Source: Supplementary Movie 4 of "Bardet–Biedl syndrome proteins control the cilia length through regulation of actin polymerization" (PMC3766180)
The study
The authors use primary kidney medullary cells from wild-type mice and from mice lacking Bbs4 or Bbs6, and other Bbs-depleted cells, to test what BBS proteins do in the cytoskeleton, cell movement and primary cilia.

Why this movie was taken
It belongs to a small set of live recordings made to follow actin in single living cells, complementing phalloidin staining of fixed cells. Non-confluent wild-type and Bbs4-null cells were transduced with Actin-GFP (CellLight BacMam) and filmed 48 h later on a confocal microscope with a 40x water objective. The single grey channel is Actin-GFP; brighter means more labelled actin. The methods give one image every 30 s for 1 h; this file has 110 frames, with no printed clock or scale bar. The file has no specific caption or genotype label, and the paper numbers these movies inconsistently, so whether these cells are wild-type or Bbs4-null is unsure.

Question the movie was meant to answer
How is actin arranged in these living cells, and where and how does that arrangement change over time?

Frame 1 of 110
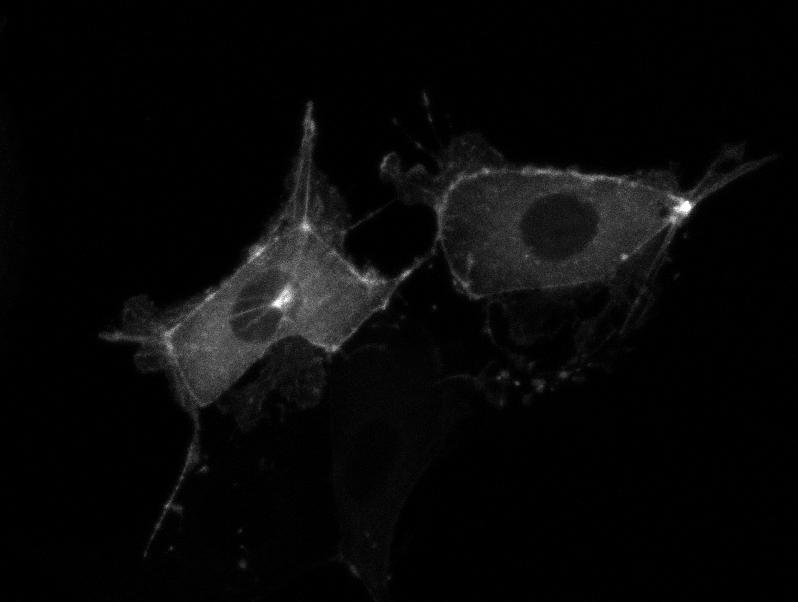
These kidney medullary cells carry Actin-GFP, which reports both unpolymerised actin and the filaments it joins. Filaments normally turn over continuously: branched networks push out thin lamellae and ruffles, bundles stiffen spikes, and myosin-bound cables pull against adhesions. The experiment asks whether losing Bbs4, a component of the cilium-trafficking BBSome, alters this organisation; the genotype here is unsure, so I cannot assign a phenotype.

Two well-labelled cells and a faint neighbour, probably expressing little reporter, are spread without forming a continuous sheet. Both bright cells show diffuse cytoplasmic actin, a largely excluded nucleus and a cortical rim, with few stress fibres resolved through the body in this optical plane. The rim runs straight or curves inward between bright corners, as expected of a contractile cortex held at discrete adhesions, although no adhesion marker is present. Fainter lamellae extend beyond it, and long, thin processes leave the corners; these could be protrusions or retraction fibres, which only time will separate. Two links already join the cells: a thick, actin-rich bridge from one cell's corner to the other's rim, and a finer strand that reaches the neighbour's lamella.

Actin is most concentrated at one tapered corner of one cell and in a patch beside the other's nucleus, from which fine cables cross the nuclear region, probably above or below it. Whether these foci persist or turn over is the first thing to follow.

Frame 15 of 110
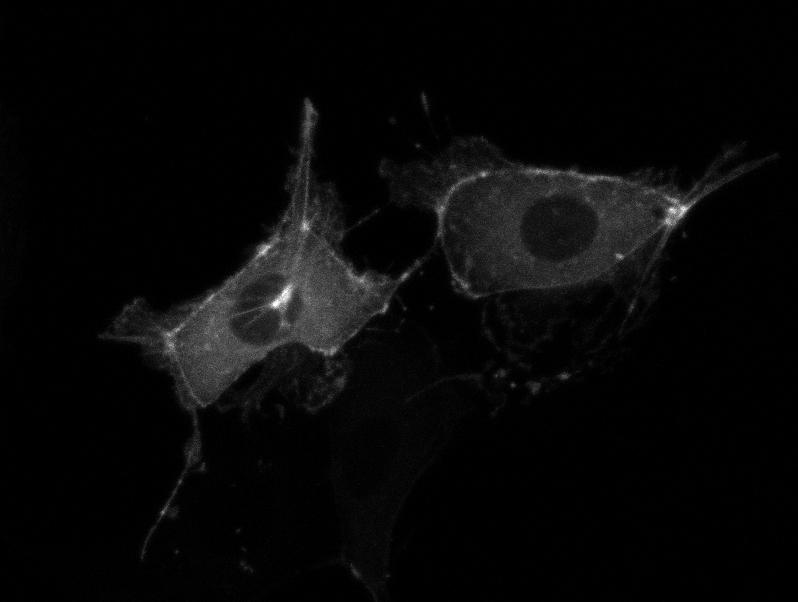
Over about 7 min, actin remodels mainly at the thin margins while the tension-bearing frame holds. Both cell bodies, their straight or inward-curving rims and the main corner processes stay nearly in place, so this is local protrusion and ruffling rather than migration. Beneath the cell with the perinuclear patch, the lamella changes from a broad veil to uneven folds and gathers actin near one corner, and the lobes around its side spike reshape. The other cell's rounded ruffle opens into a wider, fainter lamella. Arp2/3-driven branching and rapid disassembly would probably explain this.

The two actin foci diverge. The perinuclear patch persists, becoming slightly longer and narrower, and a cable running from it toward the upper corner becomes clearer, perhaps through bundling or a small shift into focus. On the patch's far side a second actin-poor sliver appears, so the patch now lies between two dark regions of the nuclear area. The other cell's tapered-corner focus begins to break up: its brightest point dims and separate spots emerge, but its excess over the cytoplasm falls by only about a fifth, mostly after the first 5 min. Actin is therefore dispersing more than vanishing, though focus could contribute. The long processes neither grow nor retract much, which favours anchored bundles or retraction fibres over active protrusions.

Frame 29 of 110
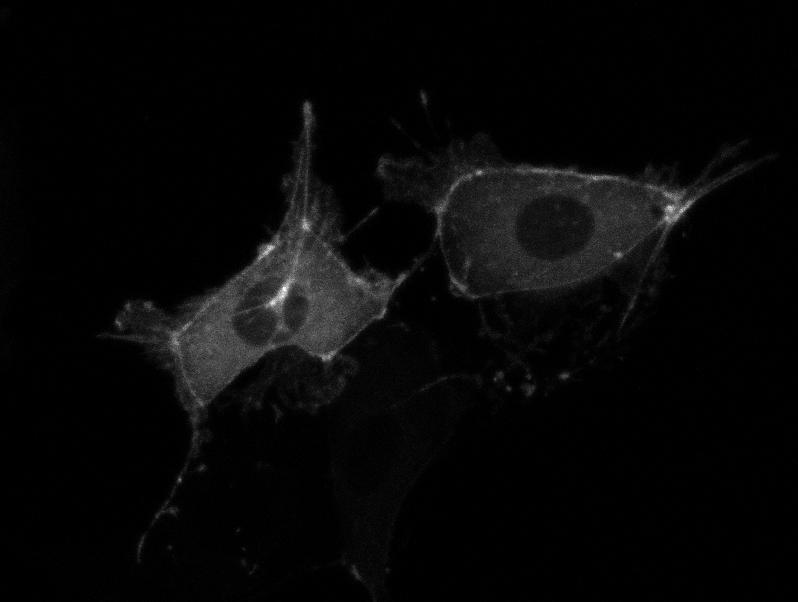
The cell with the perinuclear patch strengthens its internal actin scaffold while its margins keep ruffling. Over about 7 min the patch persists as a longer, thinner streak, and its cable to the upper corner becomes a nearly continuous bundle, consistent with bundling or alignment under tension. The smaller nuclear lobe beside the patch widens gradually from a sliver to a distinct oval, so the actin now lies along a cleft between two actin-poor regions. The bundle may be indenting the nucleus, but a second nucleus, or a lobe moving out from under the bundle or into the focal plane, would look similar, and no nuclear marker is present. The concave edge beneath becomes a smoother arch between its corners, as expected of a contractile rim.

The lower lamella and side lobe repeatedly refold, and the other cell's lamella gathers actin at its tip, all without net advance. That cell's tapered-corner focus keeps breaking up for the first 3 min or so, losing roughly another fifth of its excess actin, then holds steady as a cluster of small spots. The thick bridge between the cells also thins along its outer half, while the fine strand beside it persists. The long lower process stays extended but bends, suggesting a flexible tether with little growth.

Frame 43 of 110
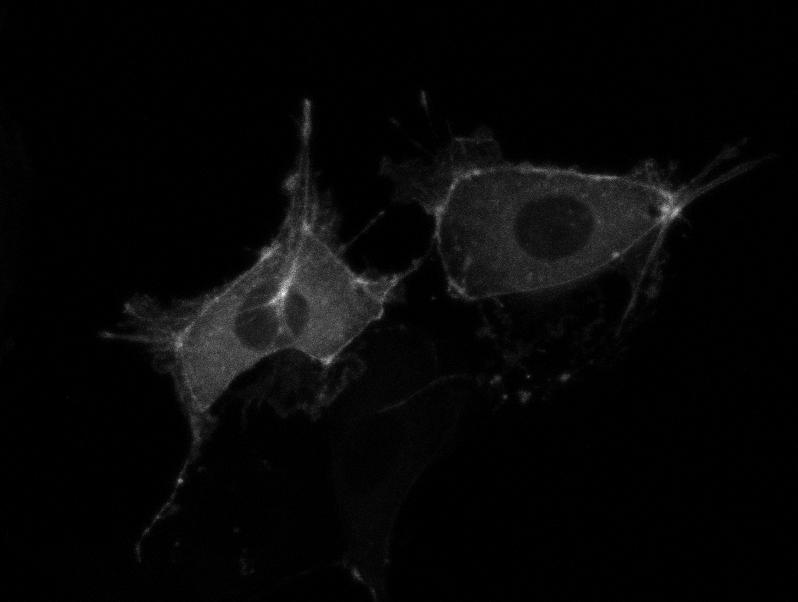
The left-hand cell gathers actin into the near half of its internal cable while the outer half begins to weaken. Over about 7 min the bundle next to the nucleus brightens against the cytoplasm and its centre moves slightly toward the upper corner, but the last stretch before that corner thins; a strand also runs lower in the cleft between the nuclear lobes. The fine cables crossing the larger lobe become less distinct. Filaments are probably being redistributed or aligned along the main tension axis, though a small focus shift could contribute. The smaller lobe stops widening, so a progressively tightening indentation is not supported.

The margins continue to turn over locally. The side lobe's rounded ruffle narrows, leaving its spike more exposed; a small knob emerges beside the upper process; and the lower lamella gathers folds near one corner. The thick bridge to the neighbour has thinned along most of its length, and at the very end a small lamella begins to bud beneath its base, from the left-hand cell's own flank. In the other cell, actin at the lamella's outer tip fades while a neighbouring ruffle raises a sharp edge, suggesting protrusive activity shifts along the margin. Both cell bodies and their anchoring corners move little, so this ruffling produces no clear migration.

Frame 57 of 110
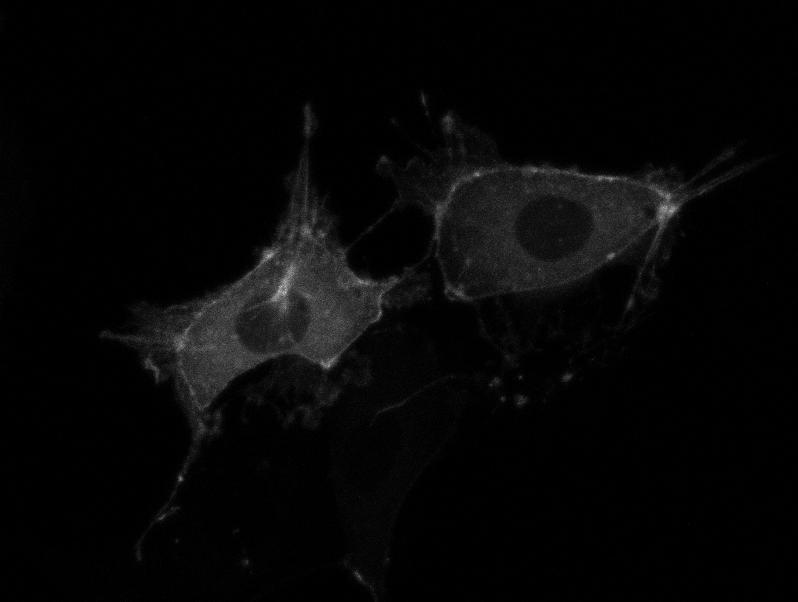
The left-hand cell partly dismantles its internal actin scaffold, and from the same side a new lamella grows toward the neighbour. Over about 7 min the cable to the upper corner fades, leaving a perinuclear streak that ends well short of it. The corner's bright cortical apex dims and gives way to several short strands and spots at the base of the upper process. Cable disassembly or loss of tension would probably explain this; local vertical movement could contribute, though the neighbouring cell stays similarly sharp.

The strand through the nuclear cleft loses roughly a third of its brightness relative to the cytoplasm. It fades most in its middle, leaving a bright wedge at the lower end, so the two dark lobes now meet between the streak and the wedge. This favours a single nucleus grooved by actin over two nuclei, though two touching nuclei are not excluded, and the nucleus sliding out from under the streak would also reduce the overlap.

The new lamella leaves the flank beside the thinned bridge and advances by about two-thirds of a nuclear width, mostly in the first 5 min, before slowing short of the neighbour. Such steady outward spreading is probably driven by branched-actin assembly. The lower lamella loses its fold beside the right corner, the neighbour's lamella becomes more ribbed, and the fine strand still spans the gap. Neither cell body translocates.

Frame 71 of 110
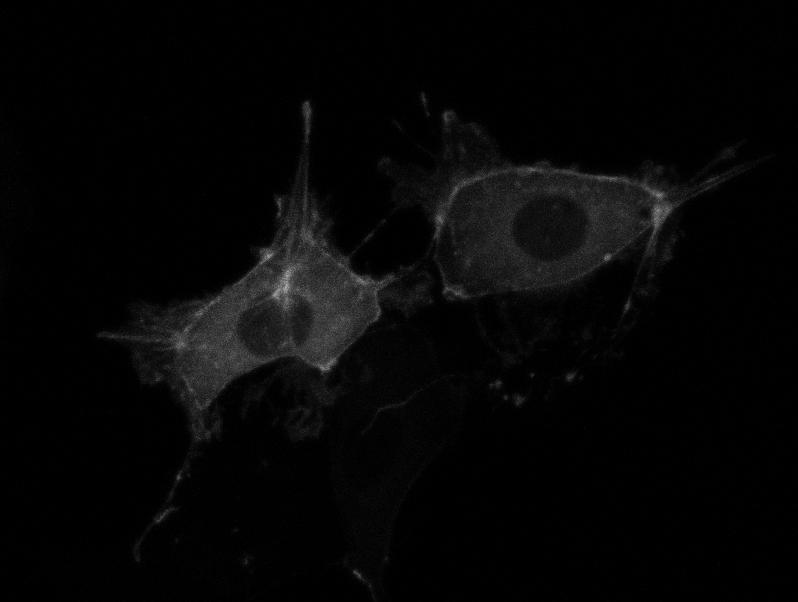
The left-hand cell's nuclear region becomes more compact while the actin in its groove narrows to a fine line. Over about 7 min the strand from the perinuclear focus to the lower notch brightens a little in the first few minutes, then settles as a thinner, straighter line that is no stronger overall than at the start. The two dark lobes draw together on either side of it. A single nucleus regaining a rounder shape would explain this; a nucleus moving relative to a strand above or below it could look similar. The focus becomes slightly shorter and more upright. The original cable to the upper corner does not return, but finer strands now run from the focus toward the base of the upper process, so the scaffold is rerouted rather than simply lost.

The cortex also re-forms: the edge from the upper corner toward the neighbour sharpens into a nearly straight rim, suggesting recovered contractile tension. Margins keep turning over, as the side lobe loses its bright fold, a small ruffle rises beside the upper process, and the lower lamella gathers into a compact ruffle. The neighbour's tapered-corner focus loses about half its remaining excess actin while the corner draws inward, probably a slow retraction. Its upper lamella loses its ribs and smooths. The inter-cell strand persists.

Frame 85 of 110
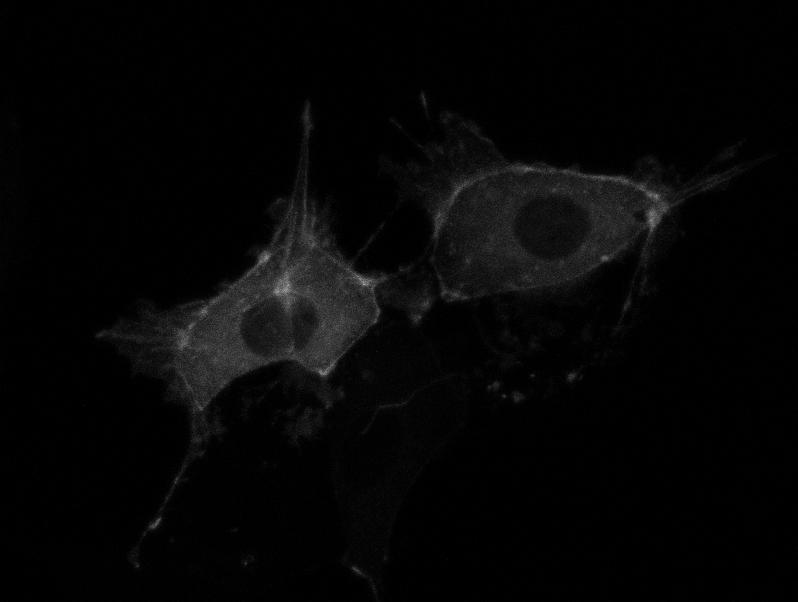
The left-hand cell keeps a thin actin strand across its nuclear region while the focus above it becomes more compact. Over about 7 min the upright perinuclear focus shortens by nearly half into a small patch capping the groove; its peak holds steady against the cytoplasm, so this is compaction rather than dimming. The fine strand changes little and still divides the two lobes. A long focus is evidently not needed to keep that division, and a persistent thin bundle could explain it. Finer strands continue to link the patch with the base of the upper process.

Protrusive activity is strongest between the cells. The left-hand cell's lamella, which grew from its own flank, now closes most of the gap to the neighbour and gathers actin along its lower free edge, building up over the first 5 min and then holding, probably by ruffling. Beneath the cell the compact ruffle breaks into faint patches, while the side lobe fans out around its spike. The neighbour's upper lamella regains ribs and loses its bright tip, so its earlier smoothing was temporary, and its tapered corner continues to creep inward.

The long lower process straightens along most of its length with little change in length, consistent with a tether regaining tension. Neither cell body translocates clearly.

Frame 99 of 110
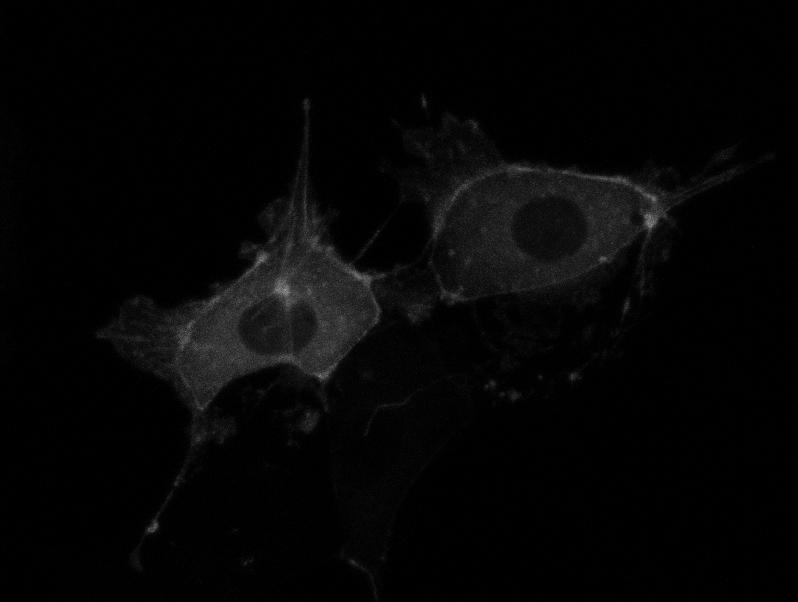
The left-hand cell's nuclear region continues to round up, but the actin strand dividing it persists. Over about 7 min the strand briefly sharpens, then settles into a fine line that still runs from the capping patch to the lower edge. The outer contour becomes slightly smoother and the notch under the patch a little shallower, while the patch stays compact and clear. The lobes remain divided by the strand, so the rounding is gradual and does not need the strand to disappear. Falling tension in a thin bundle over one nucleus would fit, although two closely pressed nuclei, or a small focus shift, remain possible.

At the margins, the side lobe fills out into a rounded lamella around its spike, and ruffles enlarge beside the base of the upper process. Below, actin persists mainly as a compact patch near each lower corner. The left-hand cell's lamella toward the neighbour loses about half of its lower-edge actin in the first few minutes and regains it by the end, so that edge is cycling through disassembly and reassembly rather than withdrawing. The inter-cell strand and main corner processes persist, and neither cell body translocates clearly.

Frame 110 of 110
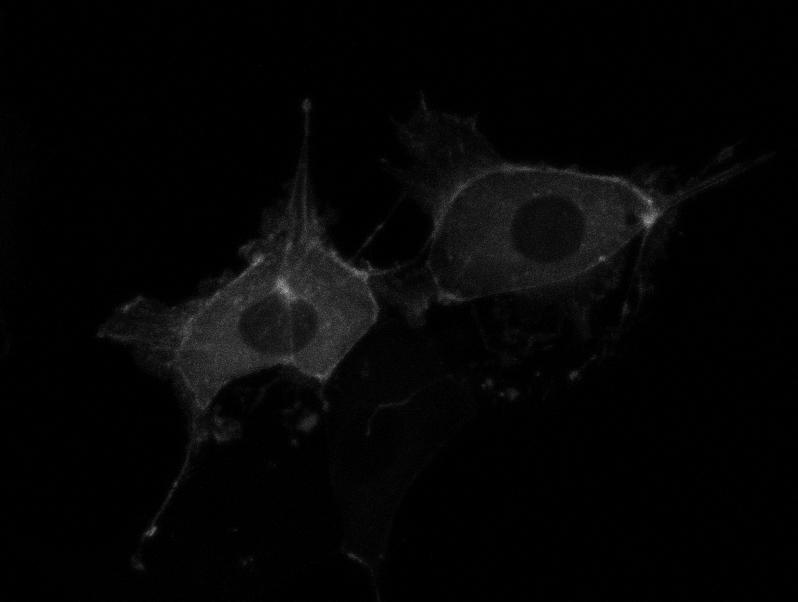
The left-hand cell holds its nuclear region in a nearly smooth oval for the last 5 min or so, still divided by a fine actin strand. The focus persists as a compact wedge pointing into a shallow notch. Strand and focus are steady while the contour rounds slightly further, so neither alone seems to set the depth of the notch.

The margins keep remodelling. The side lobe narrows, fans out again, then gathers actin along its upper edge; a ruffle beside the upper process curls up and partly flattens; and the patch near the lower left corner rounds into a compact ruffle. The left-hand cell's lamella keeps an actin-rich lower edge beside the neighbour. The neighbour's upper lamella gains short peripheral spikes, probably small actin bundles, while its tapered-corner focus stays in place.

Across the movie, rapidly changing ruffles surround a persistent, probably contractile cortex and long-lived corner processes, while internal bundles assemble, reroute and thin over minutes. The bodies do shift slowly: the left-hand cell's upper corner and lower concave edge move in the same direction by roughly a third of a nuclear diameter, and the neighbour's tapered corner recedes by about half of one, while the distal tips of the upper process and of the neighbour's corner processes stay almost fixed. This is slow retraction and repositioning rather than clear migration. Without a confirmed genotype or a matched control, none of this can be attributed to Bbs4 loss.

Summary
These kidney cells combine a persistent actin cortex, probably contractile and held at corners, with margins that ruffle continuously and internal bundles that form, reroute and thin. From 0 to 14 min, the left-hand cell strengthened a cable running from its perinuclear focus to the upper corner, and its nuclear region divided into two lobes. The outer cable was weakening by 21 min and had faded by 28 min, when the strand between the lobes had lost about a third of its brightness. The strand then narrowed to a fine line that persisted to the end (about 54 min) while the nuclear contour gradually rounded, and finer strands linked the focus to the upper process. From about 21 min that cell also pushed a new lamella toward its neighbour; it advanced about two-thirds of a nuclear width in 6 min, later closed most of the gap and stayed. Meanwhile the thick bridge between the cells thinned. The right-hand cell's tapered-corner focus lost about a third of its excess actin by 10 min and roughly half of the remainder between about 26 and 32 min. Its corner drew inward by about half a nuclear diameter, and the left-hand cell's upper corner and lower concave edge shifted the same way by about a third of one. Fixed process tips argue against stage drift. Overall signal also falls, probably partly from bleaching, so gradual dimming alone does not prove disassembly.

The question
The movie answers this partly. Actin lies in a cortical rim, corner foci, peripheral lamellae, long processes and, in the left-hand cell, a perinuclear focus with associated bundles (frames 1 and 29). Few stress fibres are resolved. Change is fastest at the margins, within minutes (the new lamella, frames 42 to 54), and slower in the internal bundles, which reorganise mainly between frames 29 and 71. The rim and main processes last throughout, although the corners slowly retreat. One optical plane cannot fully separate assembly from focus shifts, and Actin-GFP does not distinguish polymerisation from redistribution. With two bright cells, no confirmed genotype and no control, the movie cannot show whether Bbs4 affects any of this.

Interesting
First, the left-hand nuclear region is deeply notched while a thick actin strand crosses it (frames 29 and 43) and rounder once only a fine strand remains (frames 85 and 110). In stretched fibroblasts, thick actin-cap fibres leave indentation marks on the apical lamin A/C (PMC5730574), so this strand may press on the nucleus. The nucleus also shifts away from the focus by about a fifth of its width, so the notch may shrink because it slides out from under the bundle. The lobes together are only about 1.1 times the neighbour's nucleus in area, which favours one nucleus, although a companion recording contains a cell with two. Confidence in indentation is low to moderate; z-stacks with nuclear and membrane markers, plus laser cutting of the strand or myosin inhibition, would test it.

Second, the right-hand cell's tapered corner retreats while the distal ends of its processes stay nearly fixed (frames 1 to 110). This suggests retraction fibres anchored to the substrate. I am fairly confident of the retreat, less so of the adhesions; paxillin imaging and traction-force microscopy would help.

Third, a fine actin-containing line lengthens across the faint neighbour from frame 1 to about frame 70, is kinked by frame 57, and then stops near that cell's nucleus, remaining to frame 110. It could be another cell's protrusion or the neighbour's own bundle. Confidence in its growth is moderate to high, in its owner low; mosaic membrane labels with z-stacks would identify it.

